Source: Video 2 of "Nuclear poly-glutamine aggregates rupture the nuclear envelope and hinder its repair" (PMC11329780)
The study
The authors express fragments of huntingtin (exon 1) with polyglutamine (polyQ) stretches of different lengths, with or without a nuclear localization signal (NLS), in cultured cells. They use live imaging and expansion microscopy to ask how polyQ aggregates affect the nuclear envelope, a question relevant to Huntington's disease.

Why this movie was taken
It follows one human U2OS cell that stably carries RFP-NLS and was transfected with expanded, nucleus-targeted huntingtin (polyQ74-NLS). RFP-NLS is imported into the nucleus, so its distribution between nucleus and cytoplasm reports on the nuclear barrier. Left panel: RFP-NLS in magenta and polyQ74-NLS aggregates in green. Right panel: RFP-NLS alone in inverted grayscale (darker means more signal). Widefield epifluorescence, one frame every 2 min; the printed clock runs from 00:00 to 05:30, read as hours:minutes. Scale bar 10 µm. The authors added text labels and an arrowhead.

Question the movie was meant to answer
In a cell with nuclear polyQ aggregates, how do the shape of the nucleus and the distribution of RFP-NLS behave over several hours?

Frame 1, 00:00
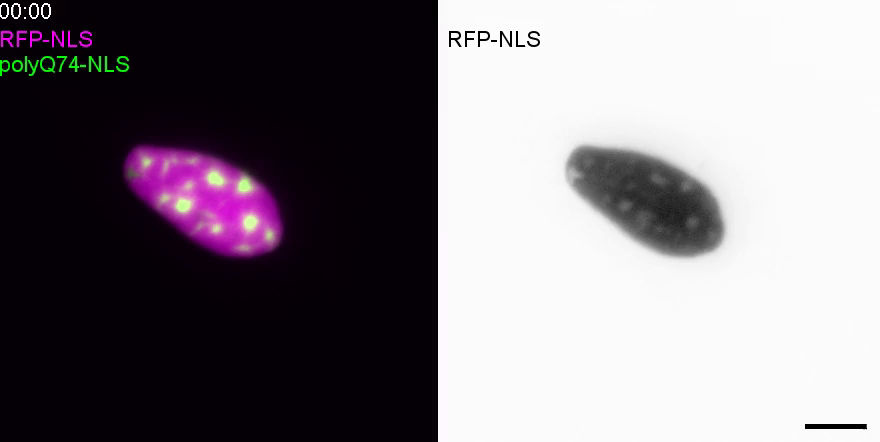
This U2OS nucleus is holding its RFP-NLS behind a working barrier while already carrying many polyQ aggregates. Normally importins carry NLS proteins through nuclear pores, Ran-GTP releases them inside, and two sealed membranes backed by the lamina keep them from leaking out. RFP-NLS therefore reports the balance of import against leakage: a rupture would spill it into the cytoplasm, and resealing would let import bring it back. A slow shift could also reflect weaker import, so speed and place will matter.

Expanded polyQ74 self-associates, and its NLS delivers it to the nucleus, so aggregates build up inside, where they could press on chromatin, lamina or membrane. The experiment asks whether such a nucleus keeps its shape and its contents.

At the start, RFP-NLS fills a smooth, elongated nucleus and the cytoplasm is almost empty of it, so there is no sign of a large leak. About ten polyQ foci of varied size are scattered through the nucleus, several near its edge. The larger ones coincide with RFP-poor spots, suggesting dense aggregates that exclude the soluble reporter. A paler, RFP-poor patch at the narrow pole has only faint polyQ signal; it may be a peripheral aggregate or a locally deformed envelope, and this frame cannot tell which.

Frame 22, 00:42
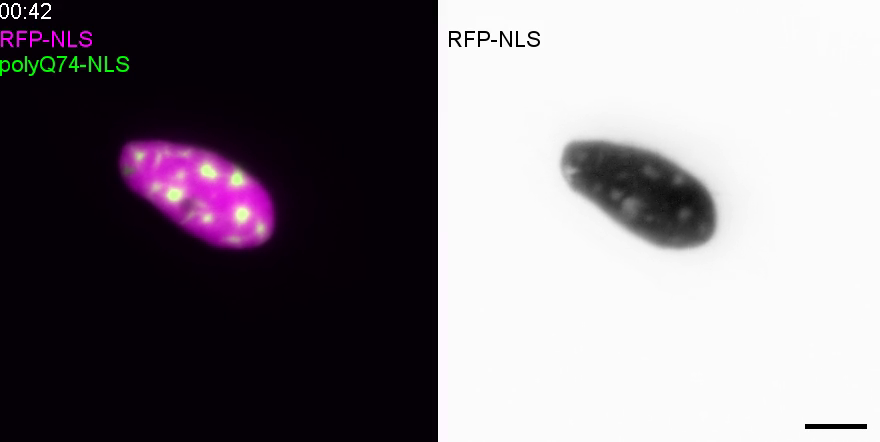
The nucleus keeps its barrier through these 42 minutes, but a local change develops inside it. RFP-NLS stays confined, with no cytoplasmic rise or abrupt nuclear loss, so nothing suggests a rupture. The nuclear signal deepens by roughly a tenth. Total reporter rises only about 5%, in the first minutes, and then holds steady while the nuclear outline shrinks slightly, so modest compaction or rounding explains the later deepening better than extra import; the nearly empty cytoplasm has little left to give. New synthesis or focus could account for the early rise.

Beside one large aggregate near the long flank, a small RFP-poor spot enlarges gradually from the first minutes into a distinct patch. It has little polyQ signal, so unlike the RFP-poor spots at the bright foci, it is not readily explained by dense polyQ displacing the reporter. The envelope above or below may be folding inward and thinning the nucleus there, or another RFP-excluding body may be growing; widefield imaging cannot separate these. The neighbouring aggregate makes mechanical stress plausible but does not prove it.

The aggregates otherwise keep their arrangement, suggesting they are held in place by chromatin or lamina. The pale patch at the narrow pole also persists.

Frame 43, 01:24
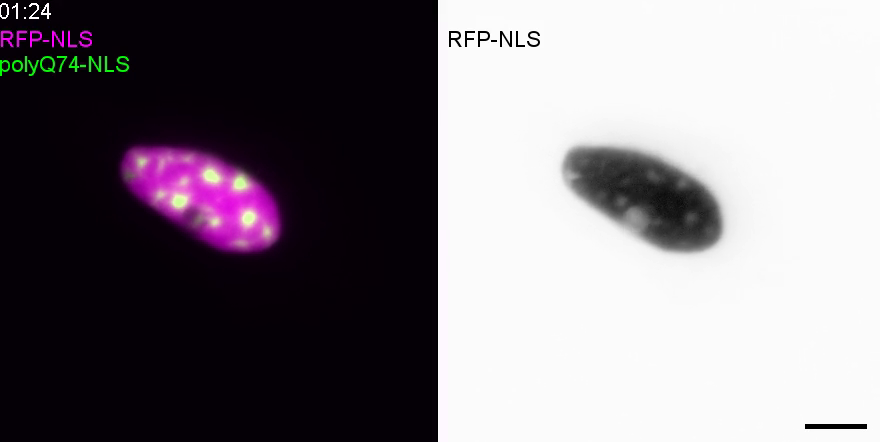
The nucleus keeps its barrier for another 42 minutes: RFP-NLS stays nuclear and the cytoplasm remains nearly empty, so import still matches or exceeds any leakage. The main change is at the RFP-poor patch beside the large flank aggregate. It widens gradually, mostly by about 01:10, into a rounded area close to the nuclear edge, then changes little.

This slow growth without loss of reporter argues against an open hole. The patch still contains RFP-NLS signal, as expected if widefield light from nucleoplasm above or below overlaps a region that excludes the reporter. Faint, strand-like polyQ signal lies along and partly within it, so diffuse polyQ material may contribute, but an inward-folded or locally thinned envelope remains possible. A membrane or lamina marker would be needed to decide.

The bright aggregates keep their relative positions and roughly their sizes, so visible aggregate growth is probably not driving the change. The nuclear outline stays smooth, with no bleb at the patch.

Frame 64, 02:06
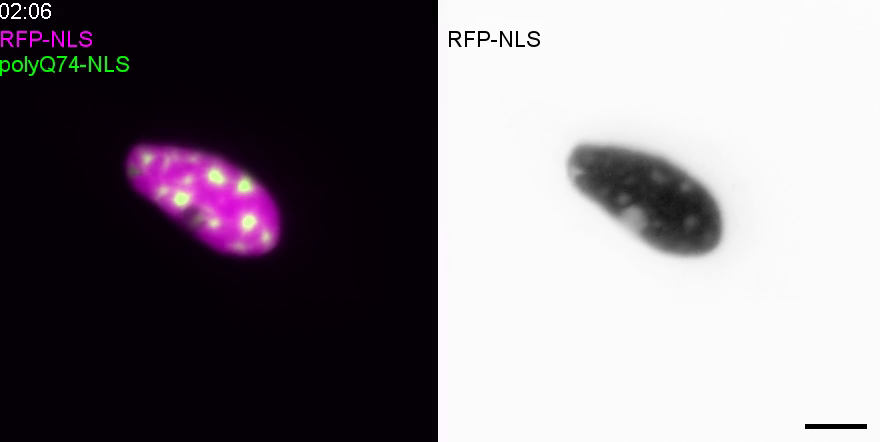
The nucleus still holds its RFP-NLS, but the disturbance at the flank now involves its border. Between about 01:32 and 01:44 the RFP-poor patch comes to meet the nuclear edge, and the adjoining flank flattens into a shallow concavity that persists to 02:06. This favours a local infolding or thinning of the nucleus over a body growing deep in the nucleoplasm, although a peripheral RFP-excluding body remains possible. Faint polyQ strands still cross the patch, so polyQ material may be lodged against the envelope there or lie above or below the fold.

The indentation probably reflects a local imbalance between cytoskeletal pressure and the resistance of lamina and chromatin, perhaps altered by polyQ; neither force is visible here. The bright aggregates barely rearrange, so none is seen pushing the border. Nuclear RFP-NLS dims slightly at most, without a matching cytoplasmic rise or a sudden step, so bleaching or focus could explain it and rupture is not indicated: deformation has so far occurred without detectable barrier loss.

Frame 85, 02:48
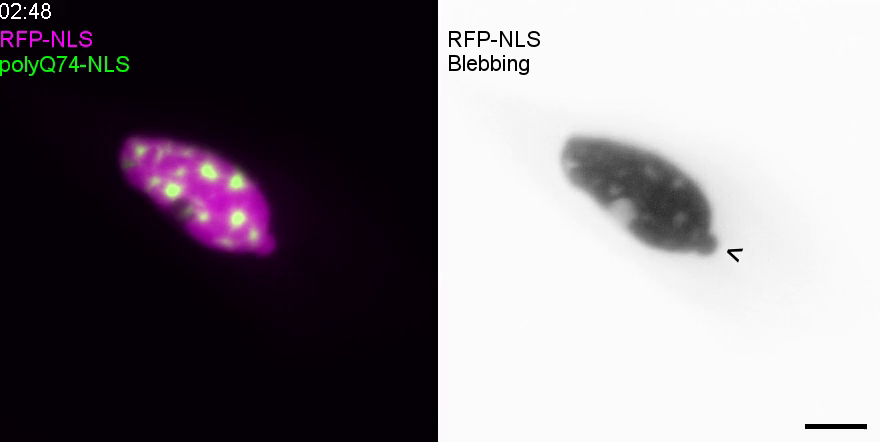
The nuclear barrier is starting to leak, and the envelope is herniating at the broad pole. The leak comes first: from about 02:12 a faint cytoplasmic RFP-NLS signal rises, earliest beside the broad pole, while equally close areas outside the cell stay flat. By 02:48 it outlines the elongated cell and the nucleus has lost about a tenth of its signal. This paired change favours slow leakage or weakened import over bleaching alone; there is no abrupt spill as from a large rupture.

The rounded pole becomes angular by about 02:20, a small bump protrudes only by 02:30 to 02:34, and by 02:48 it is a rounded bleb with a slight neck. RFP-NLS fills it, so nucleoplasm has flowed in and membrane still encloses it. In other cells, such blebs form where the lamina is weak or gapped and nuclear pressure pushes the membrane through, and they usually precede rupture (PMC13761373). Here reporter escapes before a bleb can be seen, so the visible bleb may not be the first leak site, unless a smaller one lay above or below the nucleus. A small polyQ aggregate sits near the bleb's base, so local damage by it is plausible, but no bright aggregate enters the bleb. The flank indentation persists, but the bleb arose elsewhere.

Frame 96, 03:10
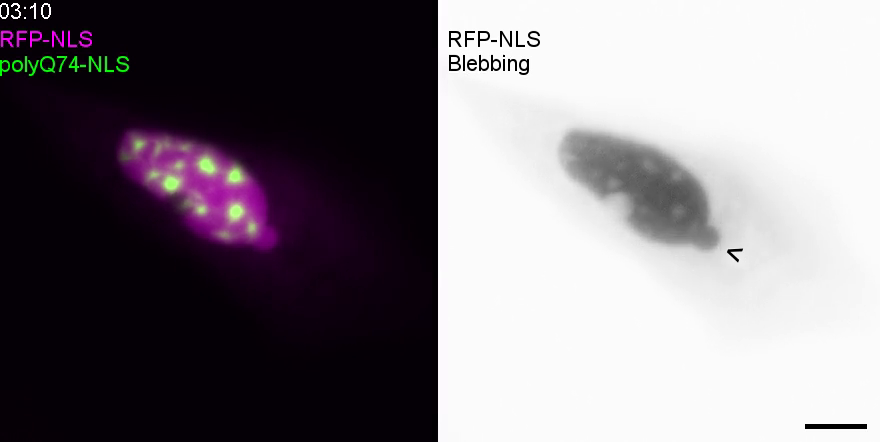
The nuclear barrier is now clearly failing, but gradually. Over 22 minutes the nucleus steadily loses RFP-NLS while the cytoplasm fills with it, until the whole spindle-shaped cell stands out; this reciprocal shift makes bleaching or focus an inadequate explanation. A large tear usually equilibrates a small soluble reporter within minutes, so a small or constricted opening, with import recapturing part of what escapes, is more likely. Failing import, with slow leakage through pores, could look similar.

The bleb swells modestly early on, then persists on its neck. It remains filled with RFP-NLS, so it has not collapsed. Its thin, probably lamina-poor membrane is a plausible leak site, but no local plume shows the exit point.

The flank patch also deepens into a sharper notch and pales toward cytoplasmic level, strengthening the case for infolding and leaving it a second candidate. The bright polyQ aggregates stay inside in the same arrangement, as expected if they are too large or too firmly held to escape with the soluble reporter.

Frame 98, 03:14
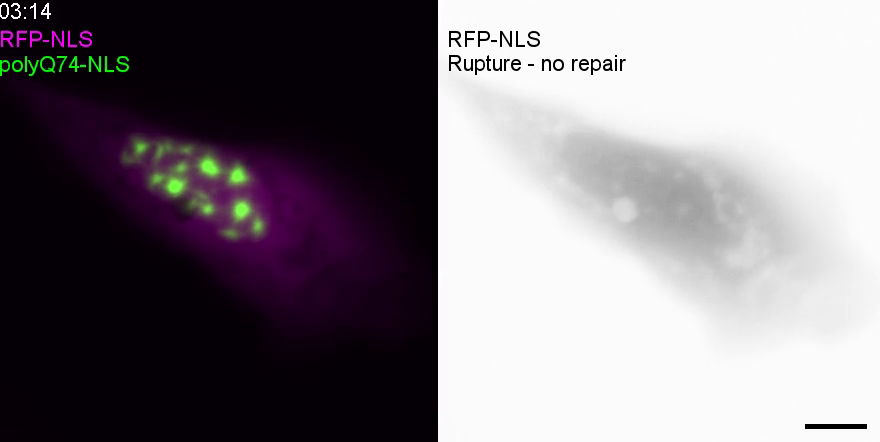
The nuclear envelope ruptures, and the barrier collapses within about four minutes. By 03:12 the nucleus has lost much of its RFP-NLS and the bleb can no longer be distinguished. Cytoplasmic reporter is stronger beside the bleb-bearing pole than in the cell's opposite tail, but by 03:14 it fills the whole cell. This points to the bleb as the exit: its membrane probably burst, and diffusion through a large opening now overwhelms import. The nucleus still reads about twice as strong as the cytoplasm beyond that pole; this could reflect cell thickness, nuclear binding, continuing import or incomplete equilibration. The authors label this "no repair", but only later frames can test that.

The polyQ aggregates keep their arrangement, so this is loss of soluble contents rather than nuclear disintegration.

With RFP-NLS now on both sides, the flank notch proves to hold a discrete round body, roughly 3 to 4 µm across, that excludes the reporter: a vacuole-like body probably indents the nucleus. Smaller RFP-poor bodies appear near the ruptured pole, probably cytoplasmic organelles outlined by the spill.

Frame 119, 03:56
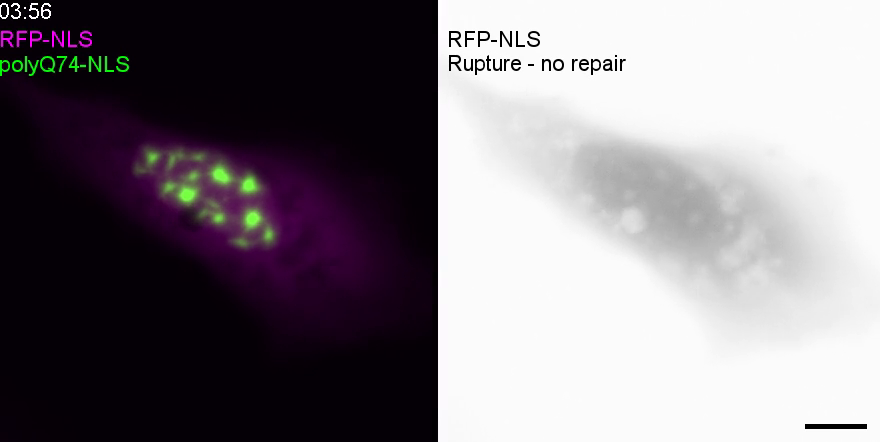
The nucleus stays open: 42 minutes after the rupture, RFP-NLS still fills the whole cell. In other cells, BAF and ESCRT-III often reseal a ruptured envelope and import then refills the nucleus, commonly within 10 to 15 minutes (PMC13761373), though in lamin A/C-deficient cells a slow class takes about an hour to recover halfway (PMC4962089). In another polyQ74-NLS cell of this study, the cytoplasm cleared within about 12 minutes of a milder rupture, so aggregates do not always prevent repair. Here the nucleus keeps the same roughly twofold excess it had just after the rupture, far short of the early contrast. Leakage therefore probably still offsets import, which supports the "no repair" label so far. Failed import through a closed envelope would look similar, because no repair factor is labelled.

The polyQ aggregates remain in nearly the same pattern and move together as the nucleus shifts about 2 µm toward its ruptured end inside a nearly stationary cell outline. They thus remain mechanically linked to a coherent nucleus, probably through chromatin and residual lamina, and no bright aggregate escapes.

The round RFP-excluding body largely travels with the flank, so it is pressed against or lodged in the nucleus. The smaller bodies near the ruptured pole rearrange, as expected of cytoplasmic vesicles.

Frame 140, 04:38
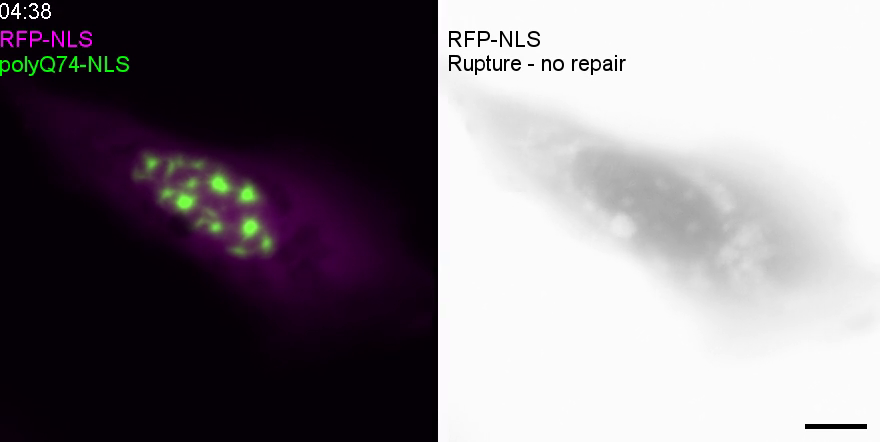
The nucleus stays leaky: nearly an hour and a half after the rupture, RFP-NLS still fills the cytoplasm and shows no sustained return to the nucleus. The nuclear excess remains modest. The nuclear border reads a little more clearly, but RFP-poor cytoplasmic bodies now line part of the broad pole and sharpen it, so this is weak evidence of recovery. Some import probably continues, yet escape still balances it. A lasting hole is the simplest reason, although impaired import behind a closed envelope remains possible.

The polyQ aggregates keep their pattern and drift about a micron together, so the leaky nucleus still moves as one mechanical unit. None grows noticeably or escapes, so they could continue to stress the envelope, but this movie cannot show that they block repair.

The round RFP-excluding body slides slightly along the flank relative to the aggregates. That favours a cytoplasmic vacuole pressed against the nucleus over one lodged inside it.

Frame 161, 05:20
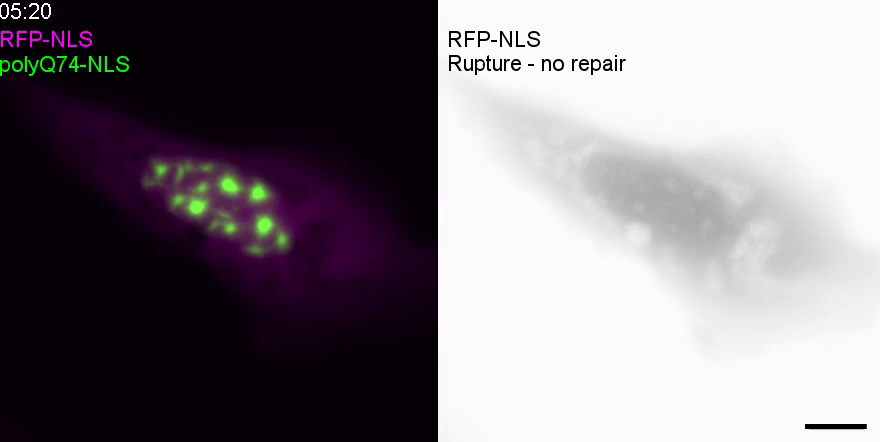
The nuclear barrier does not recover: more than two hours after the rupture, RFP-NLS still fills the cytoplasm, and the nucleus keeps only the same roughly twofold excess. Cytoplasm beyond the ruptured pole still reads about half to two-thirds as strong as the nucleus, so any remaining import is still offset by escape. Resealing usually restores nuclear reporter well within this time, and even slow repair should have shown a clear partial return, so the "no repair" label fits. A persistent opening is likely, but reduced import could contribute.

The cell is still mechanically active. Its flank draws slightly inward beside the nucleus, accentuating a broad protrusion nearer the ruptured end that was already present, and the cytoplasmic vesicles there regroup. The nucleus moves nearly 2 µm toward that end, about half of this shared by the cell outline, mostly early in the interval, and turns by about five degrees. The polyQ aggregates follow without scattering, so chromatin and residual lamina probably still hold them. The round vacuole-like body stays against the flank with no clear net slip past the aggregates, so it has settled beside the nucleus for now.

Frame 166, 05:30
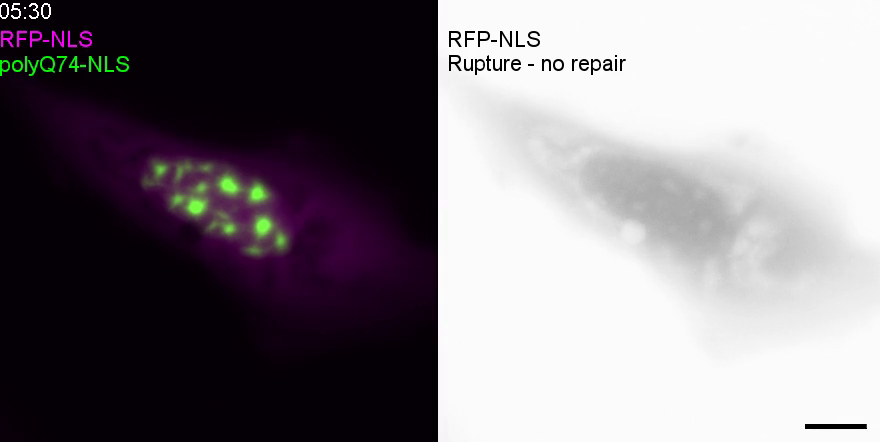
The nucleus ends the movie still leaky: in these last ten minutes RFP-NLS keeps the same roughly twofold nuclear excess over a filled cytoplasm, about two and a quarter hours after the rupture. Import and escape therefore seem to have settled into a steady balance, most simply because the envelope still has an opening, though weakened import cannot be excluded; cell thickness adds to the apparent excess.

The polyQ aggregates hold their positions and sizes, so loss of soluble contents has not loosened whatever anchors them. The round RFP-excluding body stays against the flank, wavering by less than a micron without a lasting slide, so this interval adds nothing about whether it is cytoplasmic.

Overall, this nucleus deformed, began to leak, blebbed and then burst while its visible aggregates barely changed. If polyQ contributed, it probably did so by weakening the lamina or envelope beforehand; one cell without a control cannot show that it caused the rupture or prevented repair.

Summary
A nucleus keeps NLS proteins inside by importing them through nuclear pores faster than they leak out across a sealed, lamina-backed envelope. This U2OS nucleus, already loaded with polyQ74-NLS aggregates, kept RFP-NLS almost entirely nuclear for a little over two hours. From the first minutes, an RFP-poor patch grew beside one flank and indented the nuclear border by 02:06; it later proved to be a discrete round body, probably a cytoplasmic vacuole. From about 02:12 the reporter slowly shifted into the cytoplasm, so the barrier was probably already leaking. The broad pole became angular by about 02:20, and by 02:48 the envelope there had herniated into a bleb filled with RFP-NLS. Between 03:10 and 03:14 the bleb disappeared and RFP-NLS flooded the cell, as expected if the bleb burst. Only a roughly twofold nuclear excess remained, unchanged until 05:30, so escape continued to offset import. The aggregates nearly kept their arrangement throughout, moving with the nucleus.

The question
The nucleus went from smooth to indented, then leaky and blebbed, and RFP-NLS went from almost entirely nuclear to spread through the cell, without returning. For this one cell the movie answers clearly: intact at 00:00, indented but retaining its reporter at 02:06, blebbed and leaking at 03:10, ruptured at 03:14, and unrecovered at 04:38 and 05:30. The mechanism is answered only partly. The bleb is the likely exit site of the final burst, but no hole is resolved, and the earlier slow leak has no located exit. Lack of refilling supports failed repair, although weakened import through a closed envelope could look similar. In another polyQ74-NLS cell of the study, a milder rupture was followed by recovery within about 12 minutes, so aggregates do not always block repair. Without a control cell, the movie cannot show that polyQ caused the rupture.

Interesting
First, reporter began leaving about an hour before the abrupt loss, and some 20 minutes before a bleb was visible. Two other polyQ74-NLS cells of the study showed no such slow leak before rupturing. A small opening or failing pores may have preceded the bleb. I am fairly confident of the early shift, not its route. Imaging cGAS or BAF with differently sized inert and NLS-tagged reporters could separate these.

Second, a round RFP-excluding body indented the flank before the bleb formed at another site. It might raise nuclear pressure or be unrelated. Its slip of one to two microns past the aggregates after the rupture makes a cytoplasmic location likely; any link to rupture is speculative. Confocal imaging with lamin, lysosome and lipid-droplet markers, compared across many cells, would test both.

Third, the aggregates kept their pattern for more than two hours after soluble contents escaped, and none of the bright ones entered the bleb. Anchoring to chromatin or lamina is likely, though large size alone could prevent escape. Tracking aggregates against labelled chromatin and lamin, with lamin depletion, would test this.

